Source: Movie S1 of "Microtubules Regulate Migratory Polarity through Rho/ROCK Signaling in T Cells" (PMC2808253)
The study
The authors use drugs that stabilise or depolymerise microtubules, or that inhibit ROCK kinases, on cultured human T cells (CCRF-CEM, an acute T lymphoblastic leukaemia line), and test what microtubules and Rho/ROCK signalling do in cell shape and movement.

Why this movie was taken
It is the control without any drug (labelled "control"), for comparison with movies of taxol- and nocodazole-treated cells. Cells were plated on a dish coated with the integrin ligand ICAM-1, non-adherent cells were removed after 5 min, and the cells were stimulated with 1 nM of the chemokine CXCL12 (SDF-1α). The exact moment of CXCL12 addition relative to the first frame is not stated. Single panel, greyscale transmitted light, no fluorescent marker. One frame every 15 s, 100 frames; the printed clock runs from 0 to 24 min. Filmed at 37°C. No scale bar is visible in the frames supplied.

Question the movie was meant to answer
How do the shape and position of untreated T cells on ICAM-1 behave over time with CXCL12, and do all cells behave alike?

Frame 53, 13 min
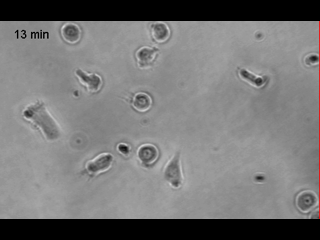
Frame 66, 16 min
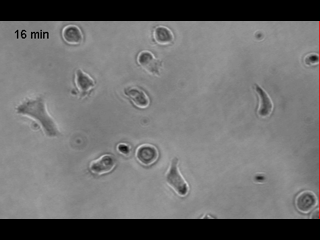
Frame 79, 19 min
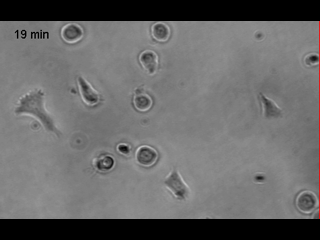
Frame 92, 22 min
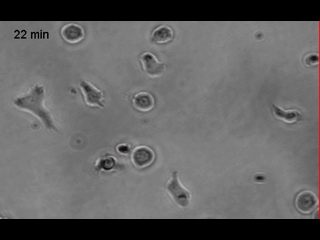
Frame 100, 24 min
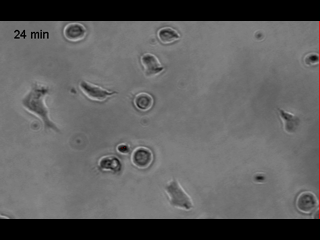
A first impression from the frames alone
Repeated new fronts emerge on the side of the cell's own retraction fibres, as if the abandoned track biases repolarisation. After rounding, the cell keeps fine fibres on its upper-left side. A brief projection near frame 57 points elsewhere, but the larger protrusions at about 66-68, 74 and 85 point toward the old fibres. The 74-77 protrusion then swings upward. None moves the body far. The background predicts repolarisation but not a preferred site at the former rear. Membrane still anchored through LFA-1 may provide local curvature, adhesion signalling or ready-made membrane for Rac-driven protrusion. With only three or four attempts in one cell, chance or a persistent internal axis such as the centrosome is not excluded.

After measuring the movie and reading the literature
Do T cells re-extend along their abandoned trail?
After one T cell rounded up, two of its four new protrusions came out close to the thin fibres at its old rear, but a second cell with such fibres protruded mostly elsewhere and a cell with none also kept reusing one side, so the trail is not shown to guide the cell.

The decisive tests, cutting the fibres or labelling the MTOC and LFA-1, cannot be made in transmitted light. The one test possible here, a second cell with fibres, came out against the claim.

What is seen. One migrating CCRF-CEM cell stops and rounds up, leaving thin fibres at its old rear, pointing left at 166°. Four protrusion episodes follow: a weak one at 59°, then three stronger ones at 153°, 122° and 152°. Two of four lie within 15° of the fibres and three of four within 45°. The strongest slides away from the fibres while extended, from 129° to 113°. The body hardly moves. Random directions give p=0.046 for all four or 0.010 for the three strong ones, but the cell was selected by eye and the first two strong episodes are nearly continuous.

What counts against guidance by fibres. Their signal had almost vanished before the first strong episode. The lower-left cell, with fibres peaking at 225°, rounds up and protrudes elsewhere: in 0 of 11 frames with clear signal is the mean direction within 45° of the fibre side, and about 10% of the signal falls there (part of the view is masked and sensitivity at the fibre side is reduced). So one of two fibre-bearing rounded cells fits. The upper cell has no visible fibre bundle, yet 36 of 36 scored frames from 56 to 95, in three bouts, fall on one side. Reuse of a side therefore needs no visible trail. That cell did protrude in other directions before frame 56, so its own preference is not permanent.

Five other movies, viewed as sampled frames, contained no comparable untreated cell.

The source paper uses this movie for polarity and migration. The text read and Figures 1, 2, 3, 4, 6, 8, 10 and S1 do not show the event. Figure 2 puts the MTOC at the rear of fixed polarised cells; in this live cell its place is unknown.

The nearest paper opened states that dividing cells respread along retraction fibres; others report attraction to a footprint and memory of the last pseudopod. Only the T-cell setting would be new.

My reading, inferred: sector memory or an internal axis, 55%; chance or correlated attempts, 28%; fibre guidance, 11%; external cue, 5%; artefact, 1%. The published memories are shorter than the roughly three minutes between the two matching episodes, which weakens the leading explanation. This is a one-movie description of three cells, not a rule for T cells.

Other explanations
Chance or correlated attempts in one cell chosen after viewing: about 28%. For: only 3-4 episodes, B and C nearly continuous; only 2 of 4 within 15°. Against: nominal p=0.01-0.046.
Fibres or remaining adhesion at the old rear bias the new front: about 11%. For: B and D are 13-14° from the fibres. Against: fibre signal nearly gone before B; first episode 107° away; C slides away; second fibre-bearing cell 0 of 11 frames; clustering occurs without visible fibres.
External cue (uneven coating, flow, gradient): about 5%. For: not excluded. Against: neighbours protrude in different directions at the same time.
Imaging artefact: about 1%. Against: protrusions last several frames and move smoothly beside fixed debris.

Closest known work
Nearest opened: PMC7614879 (passages). It states that retraction fibres guide daughter-cell respreading after mitosis and act as a memory of shape. Same: rounded cell, fibres, respreading. Differs: dividing epithelial cells. Left as new: only the same question in a non-dividing T cell on ICAM-1, where the evidence here does not support it.
PMC8257581 (opened, passages): MDCK cells leave footprints that favour polarisation toward visited areas. Differs: epithelial, deposited footprint, long time scale.
PMC7877599 (opened, passages): memory of pseudopod position and of polarity axis in Dictyostelium, similar memory inferred in neutrophils. Same: repeated protrusion at one place without fibres. Differs: cell type, shorter time.
PMC3310873 (not opened, search abstract): excitable cortex and memory model.
PMC8185649 (not opened, search abstract): WAVE complex at saddle-curved membrane.
No search hit described protrusion angles relative to fibres in rounded T cells; searches were limited to titles and abstracts.

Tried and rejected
First polar map used local variance and was dominated by a debris spot; replaced in a check. Polar maps of other S1 cells in a check were contaminated by debris, frame edge or centre slippage; the lower-left cell was redone with a mask and the upper cell with a fitted centre (which masks 60-100° because of a neighbour). Frames before 56 of the upper cell were not scored because of centre offset; the visible off-side protrusions there are reported. Top-right cell, judged by eye: a small projection at its old rear side (frames 60-64), then one at its old front side (67-70), no visible fibres and close to the frame edge, so not counted. Taxol maps drifted onto neighbours and were discarded, so no drug comparison is claimed.

